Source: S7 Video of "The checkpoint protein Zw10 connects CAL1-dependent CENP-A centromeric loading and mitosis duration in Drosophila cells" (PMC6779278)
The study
The authors use cultured Drosophila S2 cells to ask how loading of CENP-A, the histone H3 variant that marks centromeres, relates to the progress of mitosis. They change the levels of CENP-A, its chaperone CAL1 and spindle checkpoint proteins, and film living cells.

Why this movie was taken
It is the control for a CENP-A knockdown experiment. The cell was treated for 72 h with control dsRNA; a companion movie shows a cell given CENP-A dsRNA. Cells express GFP-CENP-A (shown in green, marks centromeres) and mCherry-Tubulin (apparently shown in grey, marks microtubules, including the spindle). Single panel, one cell. Widefield DeltaVision imaging with a 40X objective at 25°C, z stacks with 1 µm steps, one time point every 3 min. The full recording lasted 16 h; this clip has 11 frames, with a printed clock running from 0 to 30 min. Scale bar 5 µm.

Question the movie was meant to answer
How do the centromeres and microtubules of a control cell behave over time during mitosis, and how long does the cell take from nuclear envelope breakdown to anaphase entry?

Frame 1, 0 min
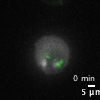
This is a single Drosophila S2 cell entering mitosis, most likely in late prophase, close to nuclear envelope breakdown. CENP-A replaces histone H3 in centromeric nucleosomes and is the foundation on which the kinetochore assembles. Kinetochores capture spindle microtubules, and those left unattached keep the spindle checkpoint signalling, which holds off anaphase until the chromosomes are attached. CAL1 is the chaperone that loads new CENP-A. The study asks how this loading relates to mitotic progress; this control-dsRNA cell should have a normal CENP-A supply and so sets the reference timing for the knockdown.

The cell is rounded, and mCherry-Tubulin is mostly diffuse in the cytoplasm, with two concentrated foci, one much brighter than the other. These are probably asters growing from separated centrosomes; the fainter one may lie at another depth. Tubulin is weaker in the region between and above them, as expected for a nucleus that still excludes it, although condensed chromosomes just after breakdown could look similar. GFP-CENP-A sits in a few clumps around this region, the largest beside the fainter aster, so the centromeres are grouped and not yet aligned. No bipolar spindle is visible. The clock probably starts near envelope breakdown, but this frame alone cannot fix that moment.

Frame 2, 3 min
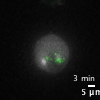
The cell still appears to be in late prophase, with its nuclear envelope probably closed to tubulin. The tubulin-poor area between the asters has changed shape and place but is at least as dark as at 0 min, at roughly two thirds of the cytoplasmic level, so free tubulin does not seem to have entered the nuclear space.

The centromeres are coming apart from one another. GFP-CENP-A, in a few large clumps at 0 min, now resolves into more separate spots, with one lying alone near the fainter aster and several at the edge of the main group. In Drosophila cells, interphase centromeres cluster, so this loosening fits chromosomes condensing and becoming individually mobile inside the nucleus; a change in focus or cell rotation could contribute.

The fainter aster has moved around the large centromere group while staying close to it, and now lies farther from the bright one, consistent with motor-driven centrosome separation along the envelope. About half of the GFP-CENP-A signal lies beside this aster, as at 0 min. With the envelope apparently still intact, this closeness more likely reflects where the centrosome sits over the nucleus, or overlap in depth, than microtubule capture. No microtubule bundles join the poles.

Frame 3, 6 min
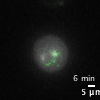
The cell has now probably entered prometaphase, its nuclear envelope having opened to tubulin between 3 and 6 min. The dark area between the asters has filled to about 95% of the surrounding cytoplasmic level, as expected once free tubulin can enter, although rotation or a focus change could contribute. In S2 cells the envelope does not vanish at once: it first opens near the poles, where astral microtubules enter, and its membranes persist into prometaphase (PMC6003134). Tubulin entry is therefore the practical sign of breakdown here.

The centromeres have been rearranged. Several GFP-CENP-A spots still crowd against the formerly fainter aster, while others now trail away from it in a loose arc, well off the line between the poles. The share of signal beside this aster, about half, is the same as before the envelope opened. The crowding alone is therefore weak evidence for kinetochore capture from one pole, although astral microtubules can now reach these kinetochores and may begin to move them. Overlap in depth could mimic some of the contact.

That aster is now the brighter one, perhaps through added microtubules or a shift in focus. The poles appear slightly closer, so the axis between them may be tilting. With no aligned plate or clear bipolar spindle, many kinetochores probably still lack correct attachment and sustain the checkpoint.

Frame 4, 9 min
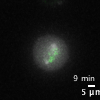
The cell is now building a bipolar spindle and is in prometaphase. By the printed bar the two poles lie about 12 µm apart, against roughly 9 µm at 6 min, and the axis between them has turned. Sliding of antiparallel microtubules, in other cells driven largely by kinesin-5, probably pushes them apart. An axis tilting back into the image plane would also lengthen it, and fits the earlier suspicion of tilt. An mCherry-Tubulin haze now spans the region between the poles, as if microtubules were spreading into the spindle, though focus may contribute.

The centromeres have moved from the loose arc into the space between the poles. GFP-CENP-A forms many small spots strung along the spindle axis rather than a plate across it. Its densest group now lies near the pole that had almost no centromeres beside it at 6 min, so the one-sided crowding has broken up. Kinetochores are therefore probably engaging microtubules from both sides, but congression is incomplete, and the checkpoint is probably still active. Sister centromeres show no separation into two sets.

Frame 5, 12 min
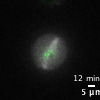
The cell has formed a bipolar spindle and is congressing its chromosomes, so it is now in late prometaphase. mCherry-Tubulin, a haze at 9 min, now forms tapering bundles that run from each pole toward the centromeres. The poles lie roughly 23 µm apart by the printed bar, close to opposite sides of the cell. S2 spindles average about 9 µm before anaphase (PMC3080273), so the bar probably overstates distances about twofold, and those given in these notes are best compared with one another. Antiparallel sliding probably continues to drive the poles outward, perhaps with cortical dynein pulling on astral microtubules, though part of the gain may be the axis levelling into the image plane. One half-spindle looks denser, through more microtubules or better focus.

GFP-CENP-A has left the pole-side cluster and gathered near the spindle's midpoint in a broad, curved band that lies partly across the axis. This fits kinetochores gaining attachments to both poles, aided by chromokinesins pushing on chromosome arms. Fainter centromeres still lie off the band, so alignment is incomplete and the checkpoint is probably still active. Despite the long spindle, the centromeres have not split into two sets, which argues against anaphase.

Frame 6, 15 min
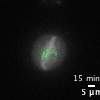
The cell is completing congression and is now in late prometaphase, close to metaphase. The broad, curved centromere band of 12 min has become a more continuous, zigzag row of GFP-CENP-A about 10 µm long by the printed bar, crossing the spindle near its midpoint. The fainter centromeres that lay off the band are no longer distinct, so they have probably joined it, though some may have left focus.

Several GFP-CENP-A signals are now elongated roughly along the spindle axis. This could reflect sister centromeres pulled toward opposite poles, as expected with bi-orientation, but neighbouring pairs overlapping in depth would look similar at this resolution.

The spindle has almost stopped lengthening, with poles about 24 µm apart against 23 µm before, suggesting that outward and inward forces are nearly balanced. Its mCherry-Tubulin bundles fan from each pole to the row, although the two halves remain unequal. The row is still uneven and unsplit, so the cell has not entered anaphase; a few incompletely attached kinetochores could be sustaining the checkpoint.

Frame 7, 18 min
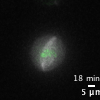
The cell is holding its chromosomes at the spindle's midpoint and is now probably in metaphase, or very close to it. GFP-CENP-A still forms a single band about 10 to 11 µm across, but the deep zigzag of 15 min has partly evened out and one end has become a dense cluster. Kinetochores pulled from both sides probably make small oscillations and corrections that tighten the plate, although rotation or focus could also merge neighbouring spots. The elongated signals are less distinct, so they remain weak evidence for stretched sister centromeres.

The spindle has filled out into a broader, more symmetrical spindle shape, with mCherry-Tubulin bundles now clearer on both sides of the formerly sparse half. This fits maturing kinetochore fibres, or more of the spindle in focus. The poles remain about 23 to 24 µm apart, supporting a near balance of forces. Sister centromeres have not separated into two sets, so anaphase has not begun, about 12 to 15 min after probable envelope breakdown.

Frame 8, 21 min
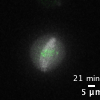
The cell is still in metaphase, or very late prometaphase, and is holding its spindle at nearly constant length and width. The poles remain about 23 µm apart by the printed bar, so the force balance seems to hold. Both mCherry-Tubulin half-spindles remain well filled, although one is again somewhat brighter than the other and the fibres that bowed out along one flank at 18 min are less distinct. Kinetochore fibres may be shifting into bundles closer to the axis, but slight rotation or focus could produce the same small change.

The dense GFP-CENP-A cluster has opened into several spots within a midzone band, so its centromeres are still shifting. One centromere signal now stands apart at the band's outer edge, beyond the densest microtubules but level with the plate. It probably belongs to the chromosome that formed that end of the band at 18 min, left isolated as its neighbours moved inward; its attachment cannot be judged. Parts of the band hint at two rows, but no clear gap divides them. Anaphase is therefore not evident 15 to 18 min after probable envelope breakdown, and the checkpoint may not yet be satisfied.

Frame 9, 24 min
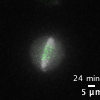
The cell has probably just entered anaphase, with sister centromeres starting to move apart toward opposite poles. GFP-CENP-A, a band across the midzone at 21 min, now forms many separate spots along about 10 µm of the spindle axis by the printed bar, nearly double its earlier reach, and spreads toward both poles. This would fit separase cutting cohesin after the checkpoint is satisfied, with shortening kinetochore fibres drawing sisters poleward. The advance is about 2 bar micrometres on each side, or about 1 µm after allowing for the oversized bar. At the S2 chromosome-to-pole speed of about 0.6 µm per minute (PMC3080273), that is under 2 min of movement.

The poles remain about 23 µm apart, so spindle elongation has not visibly begun; in some S2 cells chromosomes do start poleward before it (PMC3080273). The two halves of the mCherry-Tubulin spindle have become narrower and denser. The isolated peripheral centromere is no longer distinct.

No clear gap divides two sets, and the band has narrowed across the spindle as it lengthened along it, so a tilted or disordered plate remains possible. If this is anaphase, it began between 21 and 24 min, roughly 15 to 21 min after probable envelope breakdown.

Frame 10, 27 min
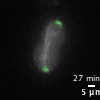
The cell is now in late anaphase, with sister centromeres fully separated into two compact GFP-CENP-A groups about 34 µm apart by the printed bar, at opposite ends of the cell. No clear centromere signal lags between them, so segregation looks complete. The gap exceeds the previous pole-to-pole length of about 23 µm, so chromosome-to-pole movement alone cannot explain it and the spindle must also have elongated (anaphase B).

The dense half-spindles are gone, leaving long, fainter mCherry-Tubulin bundles between the groups. Kinetochore fibres have probably shortened while interpolar microtubules slide apart, in other Drosophila cells largely through kinesin-5. The cell has lengthened by nearly half, from about 27 to 40 µm, and narrowed, as expected if its cortex relaxes at the poles. No clear cleavage furrow is visible.

Such wide separation supports anaphase having begun by 24 min, because at average S2 speeds (PMC3080273) the two movements together would need more than one 3 min interval to produce it. Allowing for a faster cell and onset just afterward, envelope breakdown to anaphase took roughly 15 to 24 min.

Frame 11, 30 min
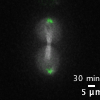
The cell is now in telophase and well into cytokinesis. The cortex has pinched at the equator from no clear furrow at 27 min to a narrow neck, about 3 µm wide by the printed bar, between two rounded, similar-sized daughters. An actomyosin ring probably drives this, positioned in other cells by RhoA activation through centralspindlin on midzone microtubules.

The long mCherry-Tubulin bundles have been gathered into one dense bundle through the neck. Its narrow tubulin-poor gap at the constriction suggests a forming midbody, though the bundle is also thinnest there. Abscission is not seen.

The GFP-CENP-A groups have parted only slightly further, from about 34 to 36 µm by the bar, so anaphase B is nearly finished. Both remain compact with no visible lagging centromeres. Envelope breakdown to anaphase remains about 15 to 24 min in this control. With the bar reading about twofold too large, the final gap is probably nearer 15 µm.

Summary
Centromeric CENP-A supports kinetochores, which link chromosomes to spindle microtubules; unattached kinetochores hold off anaphase through the checkpoint. At 0 and 3 min the cell was probably in late prophase, with two asters, clumped then loosening GFP-CENP-A, and a tubulin-poor area that is probably the nucleus. That area filled between 3 and 6 min, suggesting that the envelope opened. About half of the centromere signal lay beside one aster from 0 to 6 min, then spread between the poles at 9 min. By 12 min a bipolar spindle had formed and reached almost across the cell, and from 15 to 21 min the centromeres held an uneven band at its midpoint, probably late prometaphase to metaphase. At 24 min they had spread along the axis while the spindle narrowed, probably early anaphase. By 27 min two compact groups lay at opposite cell ends, with the spindle elongated. At 30 min a narrow neck separated similar-sized daughters, still joined by a microtubule bundle. Checkpoint activity, motors and cohesin cleavage were not imaged; their roles are inferred from other work.

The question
The movie answers the behaviour part clearly and the timing part only partly. The centromeres disperse, align (12 to 21 min) and separate into two groups without visible laggards (27 and 30 min) on a bipolar spindle. Envelope breakdown is inferred from tubulin filling the nuclear area between 3 and 6 min, since no envelope marker is present; S2 mitosis is semi-closed, so this marks opening rather than loss of the membranes (PMC6003134). Two companion control movies (S5 and S9) also show tubulin entering between 3 and 6 min on their clocks, so 0 min probably precedes breakdown. Anaphase probably began between 21 and 24 min, and certainly by 27 min. The interval is therefore about 15 to 21 min, or up to 24 min if the 24 min frame precedes anaphase. Read the same way, those controls take about 27 to 33 and 21 to 27 min, so this cell is on the quick side. A single cell cannot show the control range or the knockdown's effect.

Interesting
1. About half of the centromere signal lay beside the same aster at 0, 3 and 6 min, before and after the envelope opened, and redistributed only by 9 min. The crowding may therefore be inherited from where the centrosome sits over the clustered centromeres, rather than produced by capture from one pole. Confidence is moderate, because depth overlap could mimic contact. Faster 3D imaging with an envelope marker, with and without dynein depletion, would test it.

2. Anaphase probably began from an uneven band rather than a tight plate (21 to 24 min). Alignment in a flat plate may be unnecessary if all kinetochores are attached, or the plate may have been tilted. Confidence is low. Imaging every 10 to 20 s with a chromosome marker and a checkpoint reporter would separate these.

3. The centromeres went from a spread of about 10 bar micrometres to two groups 34 apart within one interval, then barely moved. The bar probably overstates distances about twofold, so the final gap is nearer 15 µm. Even so, reaching it in 3 min would be faster than average S2 anaphase A and B combined (PMC3080273), which suggests either that separation had already started by 24 min or that this cell elongated unusually fast, perhaps by kinesin-5 sliding with cell lengthening. Confidence is high for the abrupt separation, low for the mechanism. Pole markers, tubulin photobleaching and Klp61F inhibition or depletion after metaphase would test it.

